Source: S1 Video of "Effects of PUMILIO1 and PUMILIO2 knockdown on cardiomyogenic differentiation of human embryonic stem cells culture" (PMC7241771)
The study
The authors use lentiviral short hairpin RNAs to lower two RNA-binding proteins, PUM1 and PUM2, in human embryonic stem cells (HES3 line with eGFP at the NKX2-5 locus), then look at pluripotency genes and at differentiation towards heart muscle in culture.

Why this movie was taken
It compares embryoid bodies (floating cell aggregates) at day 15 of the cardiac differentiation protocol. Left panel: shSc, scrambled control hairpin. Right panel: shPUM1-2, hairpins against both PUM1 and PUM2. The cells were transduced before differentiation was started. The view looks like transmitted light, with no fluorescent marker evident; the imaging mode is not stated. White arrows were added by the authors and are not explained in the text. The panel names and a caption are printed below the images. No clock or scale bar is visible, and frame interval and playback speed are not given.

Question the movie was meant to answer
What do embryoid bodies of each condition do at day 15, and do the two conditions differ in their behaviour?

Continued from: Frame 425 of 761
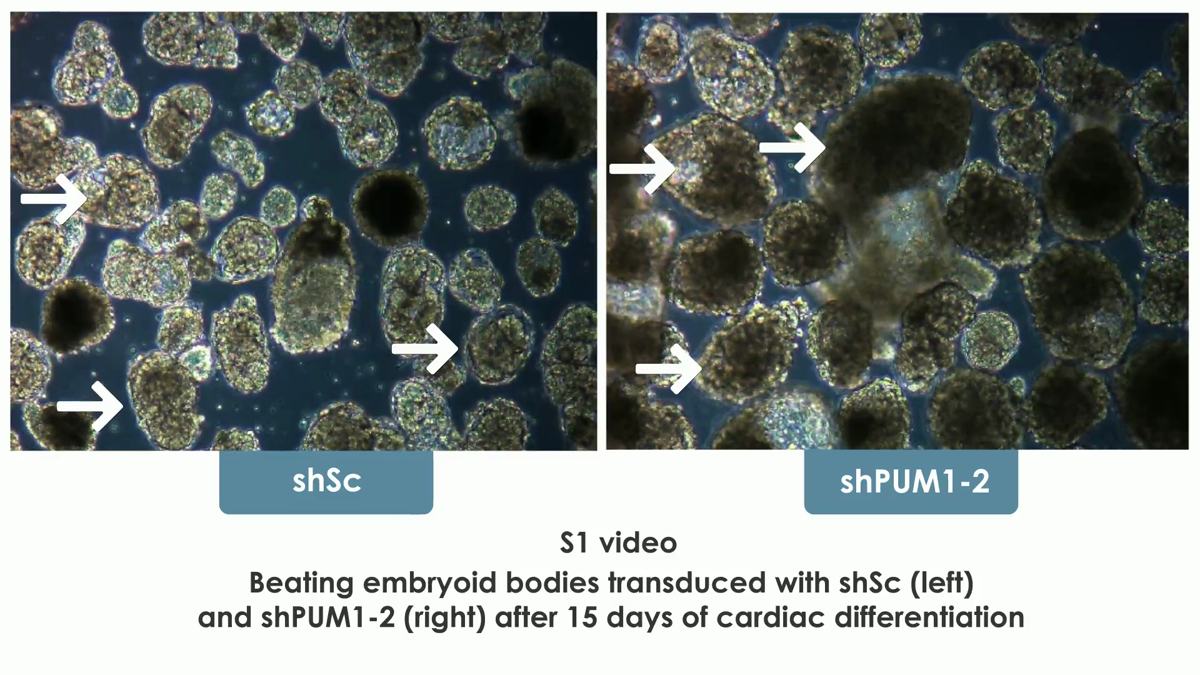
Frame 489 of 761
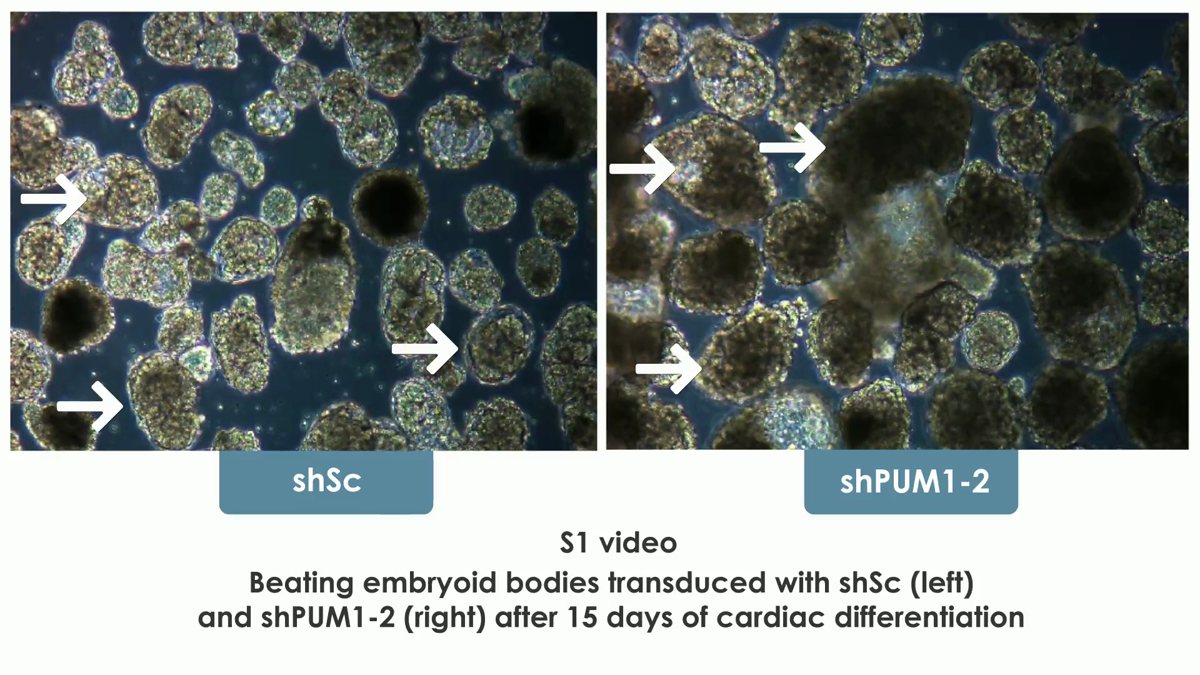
The shPUM1-2 body with the dense lobe completes a contraction and relaxes by about frame 440. Its lower margin swings over the pale tissue, holds for several frames and recoils to the same outline, which fits muscle shortening against elastic tissue better than drifting or sway. The arrowed body beside it then contracts at about 452 to 470, also returning. The free flap shifts at about 464 to 482 only while the unarrowed aggregate beneath it contracts, so its movement is probably imposed.

In the shSc culture, the upper arrowed body twitches at about frames 453 to 456 and the third at about 453 to 464. The lower one is starting its next beat as the interval ends. Its partners have already relaxed, so the aggregates remain out of step.

The round shSc body slides and turns again from about frame 430. These are replays of earlier events and do not increase the number of beats observed.

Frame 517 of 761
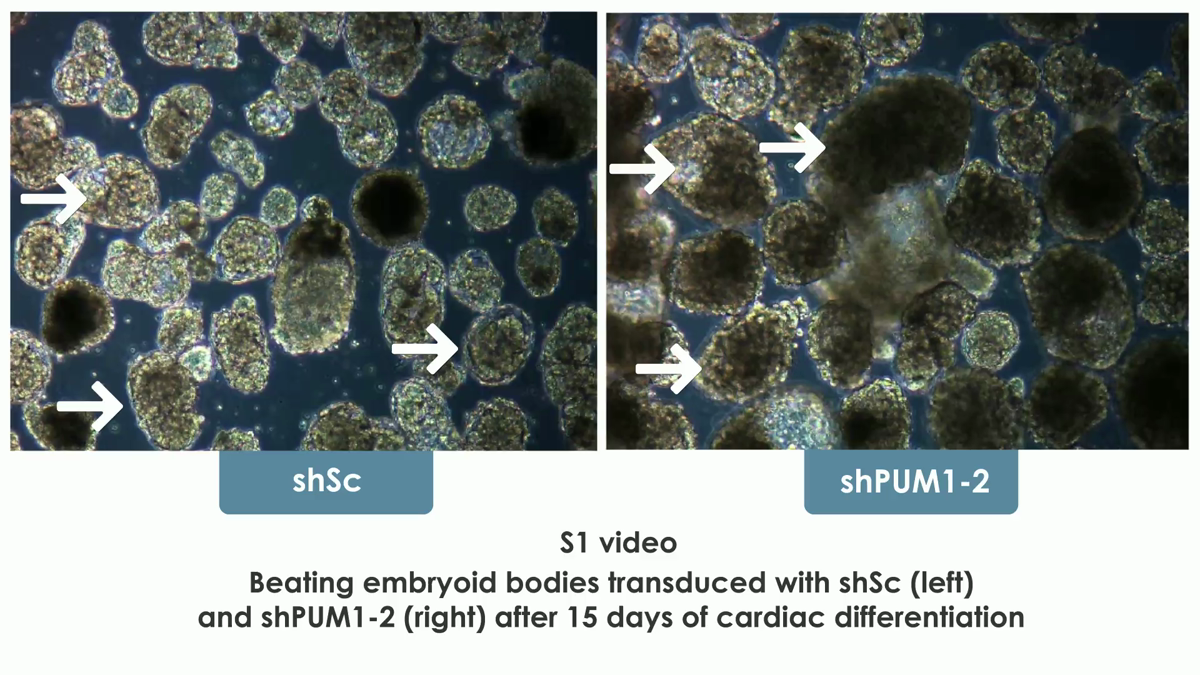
The lower arrowed shSc body beats at the start of this interval, contracted at frame 489 and back to rest by about frame 497. An unarrowed shSc body then twitches at about 496 to 508. The upper and third arrowed shSc bodies stay relaxed.

In the shPUM1-2 culture, the lobe and its pale tissue are at rest. The unarrowed aggregate beneath the free flap has just finished its contraction, so the flap settles back, and the slight change in the sheet's lower edge follows this neighbour and is not a beat of the sheet. A large unarrowed shPUM1-2 body is contracted from about frame 487 and relaxes slowly through the interval.

The round shSc body continues its one-way roll. Contraction and passive movement can be told apart here: the beating bodies return to their outlines, and the rolling one does not.

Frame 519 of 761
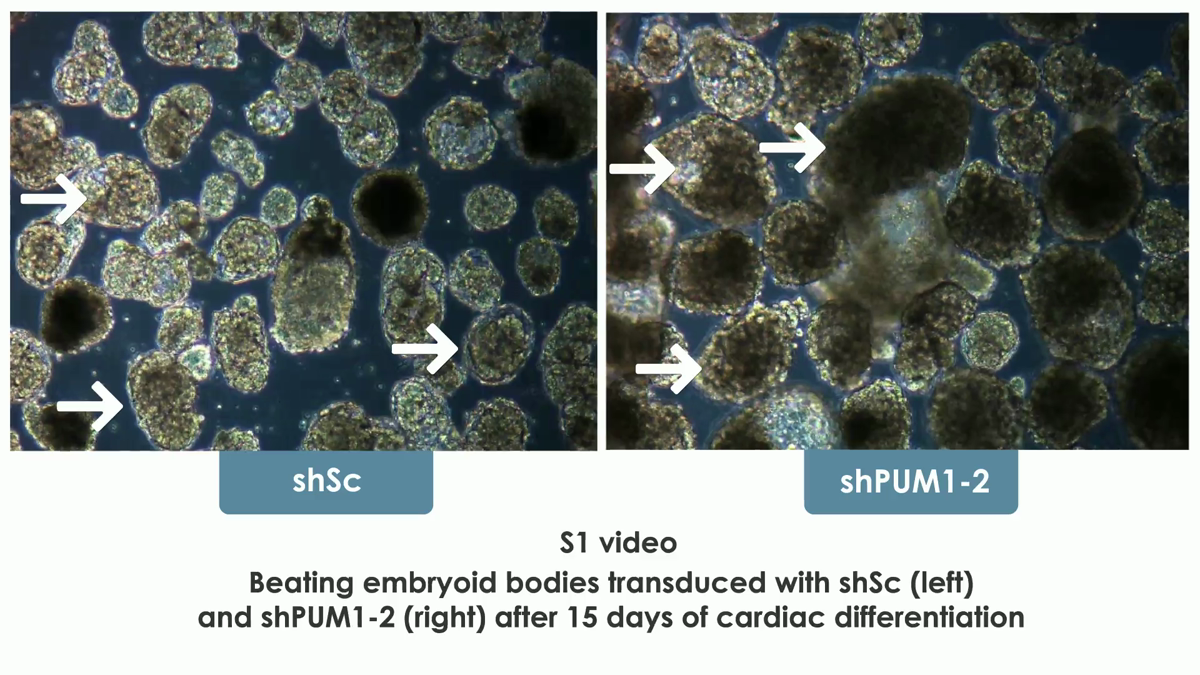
The recording restarts again between these two frames, so the cultures show no real behaviour here. Every aggregate in both panels jumps at once to the arrangement seen at frames 1 and 261. The round shSc body returns in one step from the end of its roll to its starting place.

The lobe of the shPUM1-2 body likewise changes from its relaxed outline to the low position over the pale tissue. That is the same late contraction phase with which the clip opened, brought back by the join and not a new twitch. A change confined to the lobe would have suggested muscle; a change in all bodies of both cultures at once does not. One clip of about 259 frames is being shown for the third time, and beat intervals can be read only within it.

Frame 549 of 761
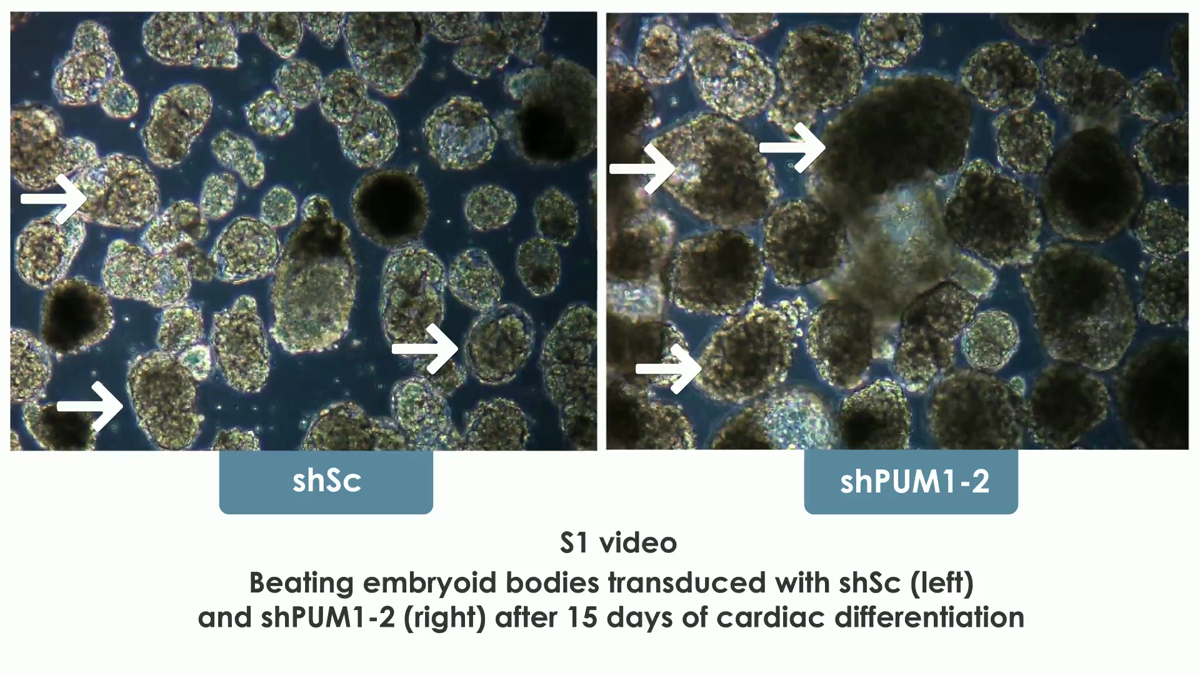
Beating resumes in both cultures in the now familiar order. All three arrowed shSc bodies contract: the lower one at about frames 525 to 535, the third more slowly at about 527 to 542, and the upper one briefly at about 542 to 547. Each twitch has its own length. The upper body is displaced for about 5 frames and the third for about 15, which could reflect how much muscle each holds, how its tissue resists, or how fast its cells clear calcium.

The shPUM1-2 lobe draws back from the pale tissue by about frame 527. The free flap then moves with the contracting aggregate beneath it, and the arrowed body beside the lobe begins to contract at the very end of the interval.

This is the third showing of the same beats. It confirms that they can be followed in both conditions, but each clip copy shows only one to three beats per body, too few to compare rates.

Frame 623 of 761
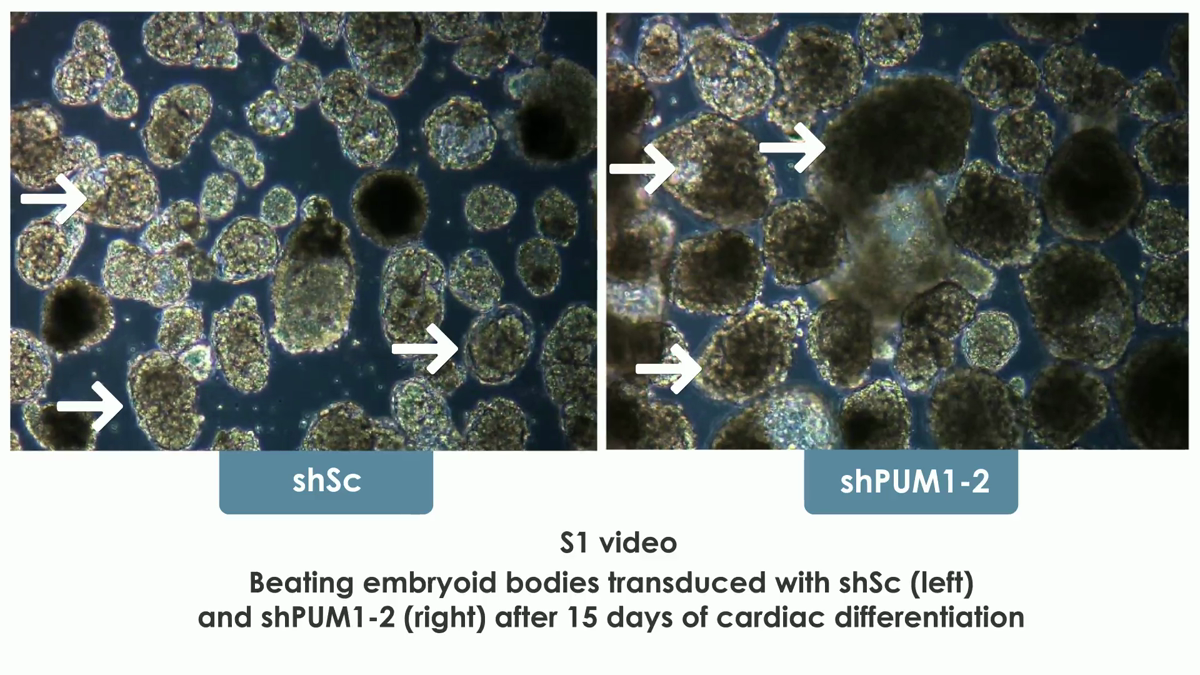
The arrowed bodies are mostly between beats. The arrowed shPUM1-2 body beside the lobe holds its contraction until about frame 563 and then relaxes, some 16 frames after it began. The lobe with its pale tissue stays relaxed throughout, and all three arrowed shSc bodies rest after the last of their twitches ended near frame 547.

Unarrowed aggregates supply the movement: one shPUM1-2 body contracts at about 567 to 576, and shSc bodies contract at about 588 to 597 and 611 to 616. Each recoils alone. A large unarrowed shPUM1-2 body, contracted since about frame 545, slackens gradually until roughly frame 590.

Long rests broken by brief shortenings are the normal rhythm of slow, immature pacemaking, so stillness in any one body here does not indicate failed differentiation.

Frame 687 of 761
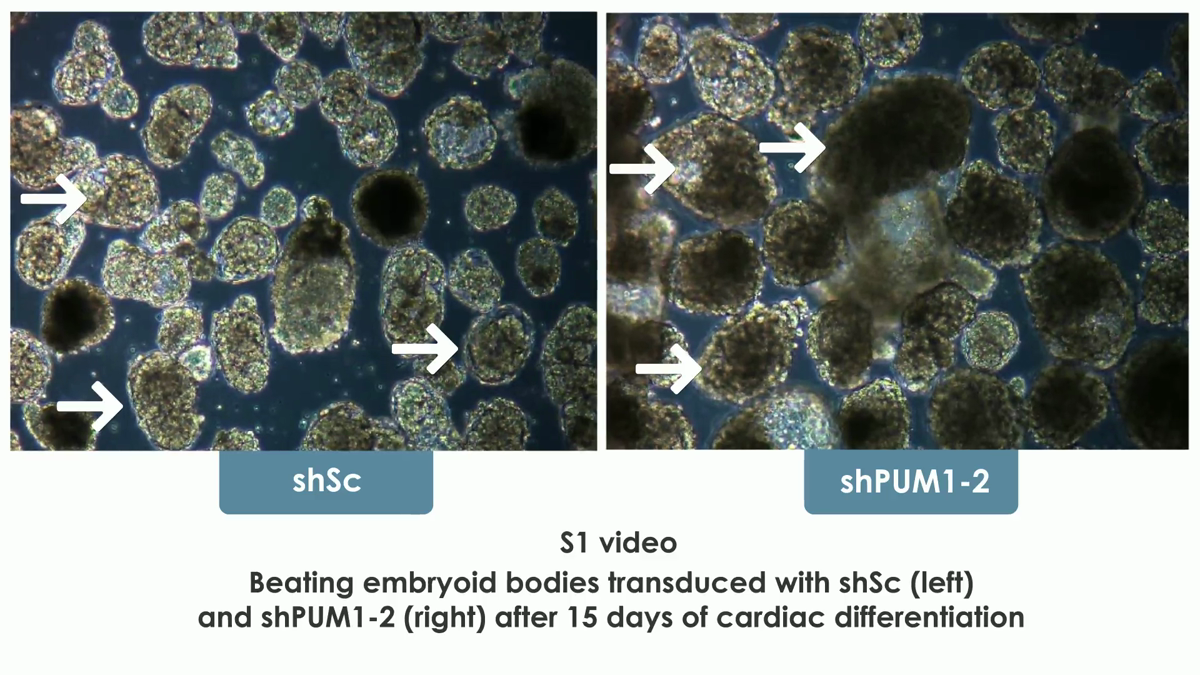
Arrowed bodies in both cultures contract in this interval. In the shSc culture, the upper one twitches at about frames 630 to 634 and the lower one at about 636 to 646, with full recoil each time. In the shPUM1-2 culture, the lower arrowed body is first tugged at about 630 to 643 while the body touching it contracts, then moves more strongly by itself at about 652 to 668.

The shPUM1-2 body with the dense lobe starts its beat near frame 682 and is still contracted at frame 687, with its lower margin swung over the pale tissue. The onset takes only a few frames. The lobe's edge moves more than the sheet, so the pull probably arises in or beside the lobe.

The round shSc body is beginning to roll again. The sequence matches the earlier showings of this clip, so it supports the same beats and does not add new ones.

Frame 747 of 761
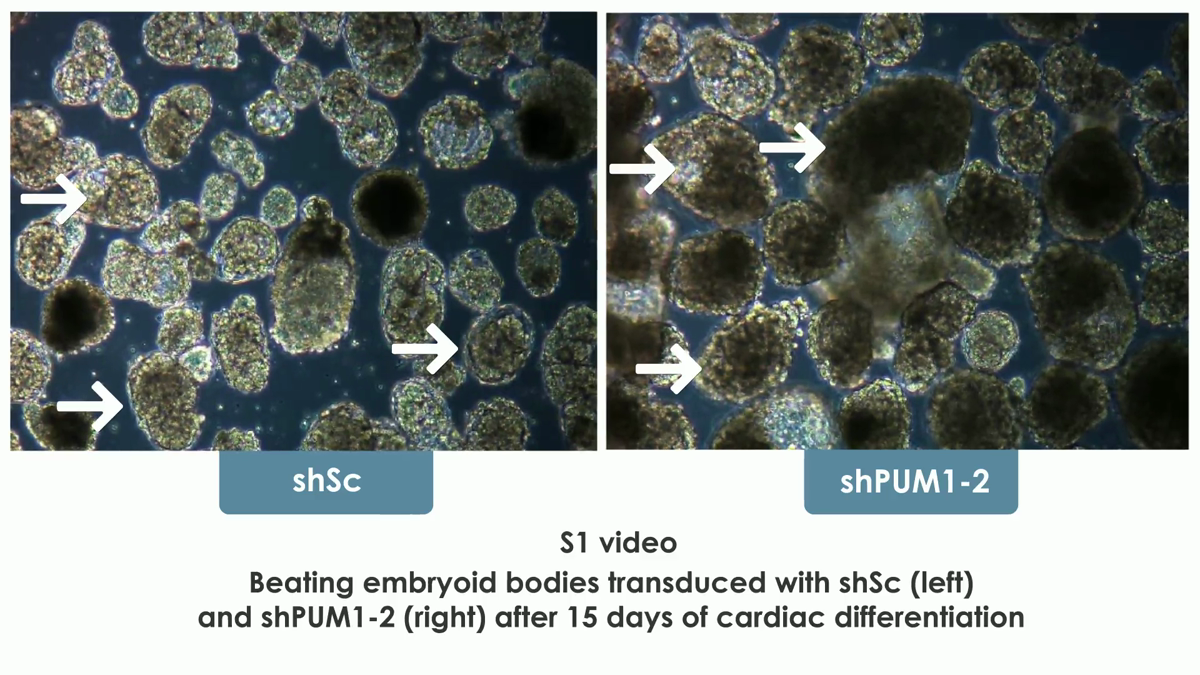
The shPUM1-2 body with the dense lobe finishes its contraction, its margin recoiling from the pale tissue by about frame 699. The arrowed body beside it then contracts at about 710 to 728 and also relaxes. The unarrowed aggregate beneath the free flap shortens from about frame 722 and carries the flap with it.

In the shSc culture, the upper arrowed body twitches at about frames 709 to 714, the third at about 711 to 722, and the lower one starts just before frame 747. The upper twitch lasts about 5 frames, while those of the two shPUM1-2 bodies last about 15 to 18. Longer contraction could follow from slower calcium handling, but also from larger, more viscous aggregates, and the panels might not have been filmed or replayed at the same speed.

The round shSc body keeps rolling in one direction.

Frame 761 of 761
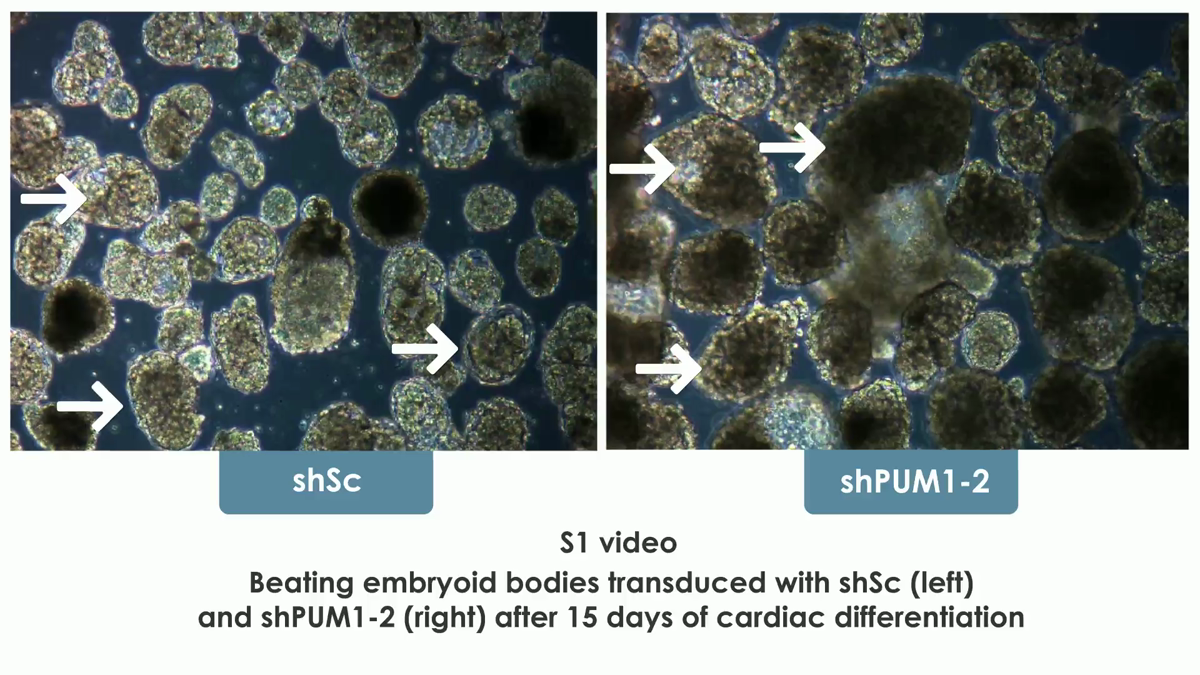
The movie stops while the cultures are still cycling. The lower arrowed shSc body completes its twitch by about frame 755, and an unarrowed shSc body begins one just before the end. The upper and third arrowed shSc bodies and all three arrowed shPUM1-2 bodies are relaxed between beats. A large unarrowed shPUM1-2 body remains contracted, and the round shSc body ends partway through its roll.

Across the clip, which is shown nearly three times, aggregates of both conditions shorten and recoil independently, as coupled cardiomyocytes within each body would make them do. The three arrowed bodies in each panel all move, as do several unarrowed ones. Combined depletion of PUM1 and PUM2 therefore did not abolish contractile tissue here.

Shared beating does not mean equal beating. Arrowed shPUM1-2 bodies tend to twitch less often and for longer in this one field, but each shows only one or two beats per copy of the clip, so a knockdown effect on rhythm is not established.

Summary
Embryoid bodies are cohesive aggregates of differentiating stem cells. In other work, their cardiomyocytes depolarise spontaneously, calcium entry triggers sarcomere shortening, and gap junctions make coupled cells twitch together. PUM1 and PUM2 mostly repress target mRNAs by destabilising them and inhibiting translation [PMC6192998], so their loss could alter how such tissue forms.

No clock is given, so times are frame numbers. The movie shows one clip of about 259 frames nearly three times: both panels jump back to the opening scene between frames 259 and 261 and between 517 and 519. Later beats are replays, and intervals count only within one copy.

All three arrowed bodies in each condition move and recoil. In the first copy, the upper arrowed shSc body twitches near frames 24, 112 and 192, the lower one near 7, 120 and 230, and the third near 11 and 193. In shPUM1-2, the dense lobe swings over its pale tissue at 166 to 180 and is finishing a similar excursion at frame 1. The arrowed body beside it contracts near 31 and 194, and the lower arrowed body near 134, after a smaller tug near 114 from a touching neighbour. Each movement is about 2 to 3% of the body's size. Several unarrowed bodies in both panels also beat. The bodies are out of step with one another, as expected of aggregates with separate pacemakers. No fusion or lasting remodelling occurs, but one round shSc body slides and turns passively from about frame 171 until the clip restarts.

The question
At day 15, embryoid bodies of both conditions beat, so knocking down PUM1 and PUM2 together did not prevent contractile tissue from forming (shSc frames 24 to 29, 112 to 129, 192 to 197 and 230 to 239; shPUM1-2 frames 31 to 47, 134 to 152, 166 to 180 and 194 to 213). That answers the main question.

The rhythms look different in this field but cannot be attributed to knockdown. The upper and lower arrowed shSc bodies beat every 80 to 113 frames and the third about every 180. Two arrowed shPUM1-2 bodies beat about every 163 to 166 frames, and the lower one gives no interval. Twitches last about 5 to 17 frames in shSc and 13 to 18 in shPUM1-2. Each body gives at most three beats, body sizes differ, and equal filming and playback speed in the two panels is not stated. In the same study's monolayer film (S2 Video), the shPUM1-2 field repeats its movement faster, about every 33 frames against about 65 in shSc, so the two films show no consistent direction. The movie cannot give rates per second, the fraction of beating bodies across the culture, or force.

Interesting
1. The arrowed shPUM1-2 bodies tend to contract for longer and less often than the upper and lower shSc bodies, and a large unarrowed shPUM1-2 body takes tens of frames to relax. Slow calcium removal or bulky non-muscle tissue could explain this. The timing is clear in this clip; its cause is a guess. Record many size-matched bodies at a known frame rate with calcium imaging, and rescue with hairpin-resistant PUM1/PUM2.

2. Touching bodies tug each other. The free flap of the pale shPUM1-2 tissue moves with the contracting aggregate beneath it (frames 204 to 222), and the lower arrowed body is displaced when its neighbour contracts (frames 114 to 126). A moving body may therefore hold no muscle of its own. Confidence is moderate. Separate the bodies, film again, and compare movement with NKX2-5-eGFP and troponin T.

3. shPUM1-2 bodies look generally larger and denser from frame 1. Knockdown might change proliferation, survival or fusion, but seeding density or magnification might differ. Confidence is moderate for the appearance and low for a knockdown effect. Measure size across replicates from aggregation onwards, with Ki67 and cleaved caspase-3 staining.

